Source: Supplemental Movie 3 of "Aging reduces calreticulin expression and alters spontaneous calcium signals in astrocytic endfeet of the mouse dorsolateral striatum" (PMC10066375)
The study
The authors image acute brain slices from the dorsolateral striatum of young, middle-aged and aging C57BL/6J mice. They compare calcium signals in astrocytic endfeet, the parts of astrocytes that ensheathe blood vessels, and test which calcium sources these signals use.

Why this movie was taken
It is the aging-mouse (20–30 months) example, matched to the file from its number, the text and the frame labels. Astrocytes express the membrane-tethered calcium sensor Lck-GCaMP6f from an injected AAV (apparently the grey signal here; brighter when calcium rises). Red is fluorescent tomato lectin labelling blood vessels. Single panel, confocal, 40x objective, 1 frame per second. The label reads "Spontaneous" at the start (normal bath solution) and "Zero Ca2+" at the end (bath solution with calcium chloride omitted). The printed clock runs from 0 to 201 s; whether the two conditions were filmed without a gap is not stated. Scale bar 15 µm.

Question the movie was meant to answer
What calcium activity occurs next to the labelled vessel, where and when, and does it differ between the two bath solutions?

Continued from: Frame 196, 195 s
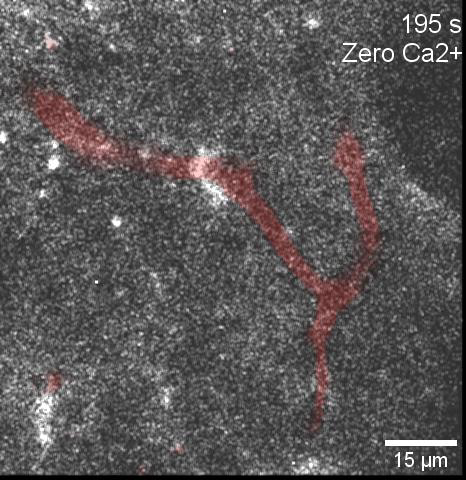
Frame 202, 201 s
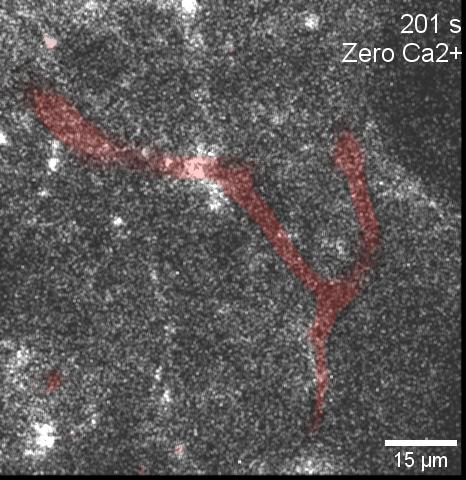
The bend endfoot sustains its second full zero-calcium transient and calcium spreads from it into the neuropil, while activity beside the cross-cut vessel retreats without recruiting the endfoot there. At the bend, Lck-GCaMP6f stays high through 201 s and stretches to about 8–10 µm along the vessel, away from the branch, while the inner side weakens slightly. Store release, or residual entry, is probably still feeding it. From 197 s a thin strand joined to the bend lengthens outward, to about 13 µm by 197 s and about 20 µm by 200 s. It is probably the process that connects this endfoot to its astrocyte, carrying the signal away from the vessel. At 200–201 s the middle stem also begins to fire.

Next to the cross-cut vessel, the near part of the strip fades by 197–199 s, leaving a bright patch about 11 µm away. Neuropil on the other side brightens by 200–201 s, again without a ring, so process activity alone does not ensure endfoot firing.

Full onsets at the bend, limb and cross-cut vessel total nine in normal bath and five here; with the neighbouring limb and the upper and middle stem they total seventeen and ten. Endfoot events therefore persist without added bath calcium but appear less frequent, consistent with store release needing entry for refilling, though rundown or chance remains possible in one slice.

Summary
In this aged striatal slice, astrocyte endfeet around a branching vessel, probably a capillary, and a small cross-cut one fire recurrent calcium transients, reported beneath the membrane by Lck-GCaMP6f. Calcium rises locally, often covers 10–20 µm of vessel within seconds, then clears, with most events lasting about 5–15 s at half height, presumably through pumps.

In normal bath (0–100 s), the bend is already high at 0 s and fires again near 29, 65 and 96 s. The limb between bend and branch fires near 16, 45 and 75 s, the cross-cut vessel near 12, 44 and 70 s, and the neighbouring limb near 8, 25 and 67 s. The stem holds at least two territories: the upper stem fires near 3 and 63 s, the middle stem near 8, 35 and 75 s. Territories usually fire apart, but a slow front of 2–3 µm/s runs from the limb around the outer edge of the bend at 18–28 s.

In zero-calcium bath (101–201 s), the bend fires near 130 and 195 s, the limb at 164 s, the cross-cut vessel near 123 and 167 s, the neighbouring limb near 112 and 163 s, the middle stem near 129 and 200 s and the upper stem at 168 s. The same limb-to-bend front recurs at 168–174 s. Neuropil processes also stay active. Internal stores, perhaps through IP3 receptors, probably supply much of this calcium, with entry helping to refill them.

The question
Partly answered. Endfoot activity next to the labelled vessel is local and recurrent in normal bath (0, 29, 45, 65, 75 and 96–100 s). It clearly persists with calcium omitted (130–135, 164–165 and 195–201 s), at the same sites and with similar steep rises and, at the bend, similar clearance. Full onsets at the bend, limb and cross-cut vessel fall from nine to five over about 100 s each, and at all six sites from seventeen to ten, so events look less frequent. The neighbouring limb's events also look shorter.

That difference is uncertain: events are few, the recordings are almost certainly cut at 101 s with a step down in overall signal, time in the new bath is unknown, and rundown, bleaching or focus shift could contribute. Without a chelator, residual entry remains possible. One aged slice cannot show an age effect.

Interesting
1. A slow front twice runs from the limb to the bend's outer edge (18–28 and 168–174 s), once followed by a bend transient and once failing. The outer edge also rises without such a front (57–64, 118–129 s), and the bend fired at 195 s with little outer-edge lead. Adjoining endfoot territories may be coupled by a weak relay that succeeds only when the receiver is ready. In other work endfeet share connexin gap junctions (PMC8692511). Moderately sure of the front, less of its cause. Test with gap-junction block, local IP3 uncaging and single-astrocyte labelling.

2. Bend, limb, middle-stem and cross-cut endfeet repeat at roughly 26–40 s intervals in normal bath but at different phases. A recovery time, such as store refilling, could set when each can fire, without a common pacemaker. Low confidence, with only three or so events per site. Test with long recordings, ER calcium imaging and store-operated entry block.

3. Neuropil signal moves toward the cross-cut vessel before a ring event (62–75 s) and precedes others (113–123, 166–170 s), but not always with one (189–201 s), while a strand lengthens away from the bend endfoot at 197–201 s. Signals may therefore travel both ways between processes and endfeet. Low to moderate confidence, since chance overlap is likely in active neuropil. Test by labelling single astrocytes and stimulating one process optically.

